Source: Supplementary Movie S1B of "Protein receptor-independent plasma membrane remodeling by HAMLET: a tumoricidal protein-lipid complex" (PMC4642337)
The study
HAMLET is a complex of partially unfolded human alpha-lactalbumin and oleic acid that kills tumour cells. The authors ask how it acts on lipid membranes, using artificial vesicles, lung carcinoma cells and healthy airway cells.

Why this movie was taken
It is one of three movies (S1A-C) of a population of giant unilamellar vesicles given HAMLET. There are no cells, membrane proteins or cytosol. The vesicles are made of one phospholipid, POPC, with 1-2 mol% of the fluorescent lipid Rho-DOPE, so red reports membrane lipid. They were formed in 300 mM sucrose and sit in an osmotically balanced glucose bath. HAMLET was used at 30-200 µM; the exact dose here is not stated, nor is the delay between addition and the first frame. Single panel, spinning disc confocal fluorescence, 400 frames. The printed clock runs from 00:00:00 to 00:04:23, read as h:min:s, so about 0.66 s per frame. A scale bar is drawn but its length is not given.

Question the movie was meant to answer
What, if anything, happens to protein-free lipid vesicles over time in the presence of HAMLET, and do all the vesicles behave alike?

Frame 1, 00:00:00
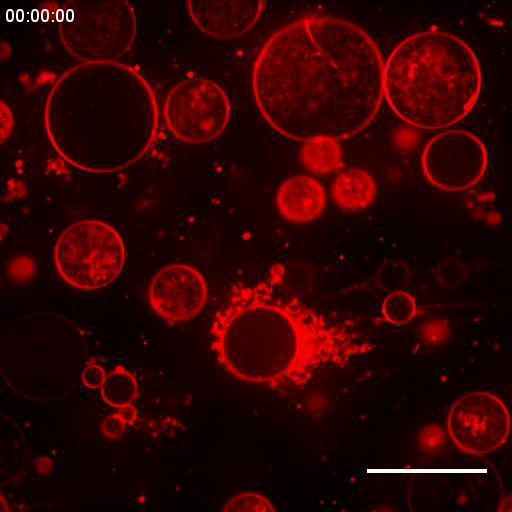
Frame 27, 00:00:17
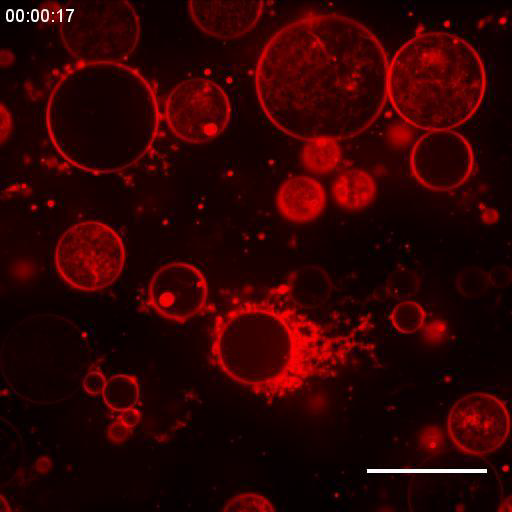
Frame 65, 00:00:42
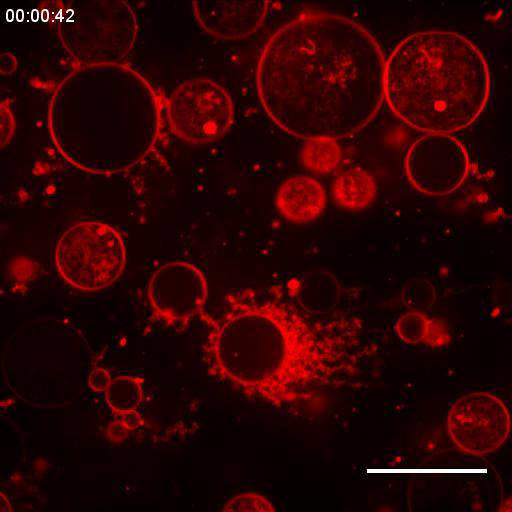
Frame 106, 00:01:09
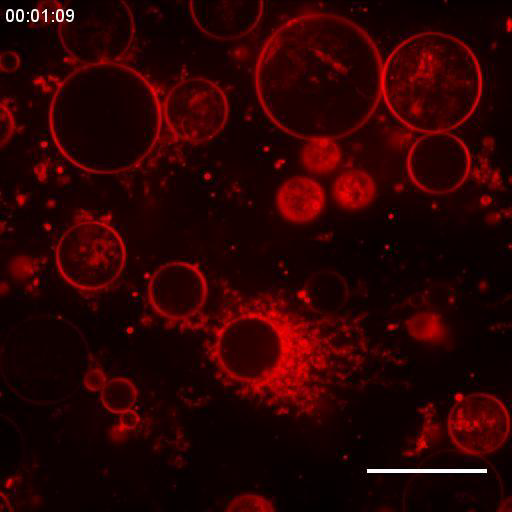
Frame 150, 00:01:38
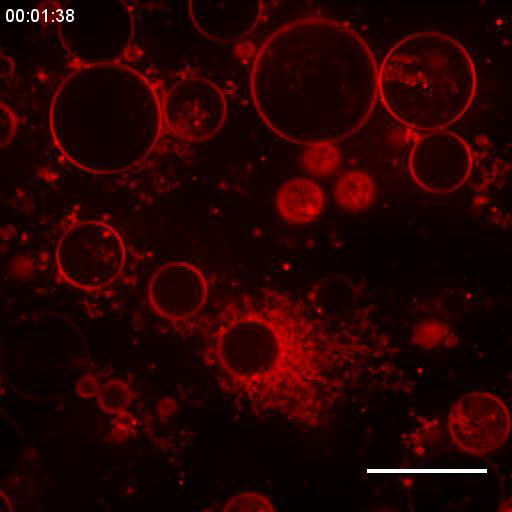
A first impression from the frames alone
Internal membrane is lost while external tufts appear, as if inward curvature were switching to outward. Seen: several lumens begin mottled or tangled and end nearly clear with closed rims. External tufts or strands appear beside some of them around the same time (neighbour by about 0:37-0:42, mid-left from about 0:46, three small vesicles at about 2:00-2:40). Known: unequal sugars or leaflet areas can stabilise inward tubules, and material added to the outer leaflet favours outward curvature. Inference: oleic acid or protein entering the outer leaflet could retract inward tubules into the wall and then push the same area outward. This would unite clearing, temporary slack and tuft growth. The notes treat clearing mostly as absorption, release or loss of focus, case by case. Passage across the wall is not resolved, and no untreated control is available.

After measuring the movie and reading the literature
Lipid-packed vesicles empty as outer tufts grow
In artificial vesicles given HAMLET, all nine measured vesicles that started packed with membrane lost much of it over minutes while membrane tufts gathered outside, but the movie does not show that the same membrane turned from inside to outside.

The key test, following inner membrane through the wall, cannot be made on this single-section movie, and two indirect tests went against a simple switch: clearing comes first in only 4 of 9 vesicles, and empty vesicles gain outside membrane too.

What is seen is solid. Nine of nine measured vesicles that start mottled or tangled lose lumen signal; two of two empty ones stay flat. Half-clearing times run from frame 15 to 370, so neither bleaching nor a common focus shift explains it. Close views show tufts on the neighbour as it empties, on the mid-left vesicle as its tangle dwindles, and around the small trio as they distort and round up clear.

Retraction of inward tubules has one direct example. In S1C, tubules visibly attached to one vesicle's wall vanish over about 130 frames while the rim stays bright and the radius rises about 5%. That vesicle was also relaxing as a neighbour collapsed, and it grew no obvious tuft. In the oleic acid/oleate movie S4, empty lumens fill with tangles; HLA alone does neither. These contrasts come from one movie each and do not identify a leaflet mechanism.

Whether that membrane is then pushed outward is untested. Clearing and steepest tuft growth lie within 30 frames in 5 of 9 vesicles and 59-139 frames apart in the rest. Rank correlations are 0.47 to 0.85 depending on the measure. Net of background, 5 of 9 filled vesicles gain more outside signal than both empty ones, one of them marginally, and 4 do not. In 8 of 9 the outside gain is smaller than the loss from disc plus rim. Both empty vesicles gain outside signal at constant radius, so constant radius in filled ones is no proof of area transfer. Parallel responses to the same exposure fit at least as well. A further route exists: one packed S1A vesicle loses its wall and spills small vesicles, and the S1B trio may do something similar.

The paper mentions vesicles with internal membranes, inward tubules from oleate and outward tubules from HAMLET, but the passages and Figs 1 and 2 that I opened do not describe inner membrane being lost. Fig. 3 was not opened as an image. Nearest opened paper: PMC8564416, where inner nanotubes retract into the wall under tension. What remains new is loss of inner membrane in HAMLET, a new case of a known kind; a true in-to-out switch stands at 0.18.

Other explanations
1. Parallel responses to local HAMLET exposure, with no shared membrane: about 55%. For: 2 of 2 empty vesicles also gain outside membrane; order is mixed (5 v 4 of 9); the correlation needs only common exposure. Against: no decisive evidence; local dose is not measured.
2. Release of inner vesicles or tubules through a transient opening. For: 1 S1A vesicle distorts, loses its outer wall and spills a chain of small vesicles, frames 55-110; in the S1B trio, small1 and small2 go out of round and beads gather at frames 186-240 as they clear. Against: closed rims of near-original size return; no opening is seen in neighbour or mid-left. About 55% for the trio, 20% for the tangled vesicles.
3. Inner lipid leaves the imaged plane. For: single section; the trio is blurred; bleach-corrected disc signal falls in 9 of 9 filled vesicles without an equal annulus gain in 8 of 9. Against: asynchronous clearing, near-constant radius, direct retraction in S1C. About 20%, not excluded for any one vesicle.
4. Bleaching as the cause of clearing: rejected (lumen falls against its own rim; dark lumens flat).
5. Drifting debris adds to external signal: it does, as far background rises in every vesicle's surroundings, and may explain all of the net rise in 4 of 9.
6. Solubilisation or loss of inner membrane across a leaky wall: about 10%, untestable here.
These overlap and need not sum to one.

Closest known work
Nearest opened: PMC8564416 (passages): lumenal nanotubes joined to the vesicle wall retract into it under aspiration tension. Same: inner tubules as area store, clearing into the wall. Different: mechanical trigger, other membranes, no HAMLET and no outward tufts in the passages read. 
PMC2826418 (passages opened): HAMLET binds GUVs, and internal convoluted membranes develop in tumour-cell plasma membrane vesicles; opposite direction. 
PMC3705284 (passages opened): melittin increases liposome area at constant volume, with tubulation, pearling, pores; same area logic, no clearing of inner tubules in passages read. 
Abstract openings only: PMC6081385 (inward nanotubes in electroformed charged GUVs); PMC10598287 (lysolipid in outer leaflet, outward budding); PMC10859933 (area regulation by osmotic cycles). 
Left as new: loss of inner membrane from filled POPC vesicles in HAMLET, 9 of 9 in one movie. No match for an in-to-out switch was found, but searches covered titles and abstracts only, with no exhaustive reading.

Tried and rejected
Bleaching and whole-field focus shift as causes of clearing were rejected. Circle tracking failed for the fringed vesicle and small3 and drifted for small1; the fringed vesicle is excluded and the trio remeasured with fixed circles. Dark_R's listed half-clear frame (373) is only noise around a flat trace, and dark_UL is measured only to frame 285. Filled-v-empty test of tuft size: no clean separation. Order test: against a clearing-first rule (4 of 9). Lipid budget: disc loss exceeds annulus gain in 8 of 9 filled vesicles; inconclusive from one section. The idea that filled vesicles tubulate without shrinking whereas empty ones must shrink was dropped, because both tracked empty vesicles keep their radius while outside signal rises. Four versions of the timing correlation were run without correction; one is weak (0.47, p 0.095) and all are exploratory.

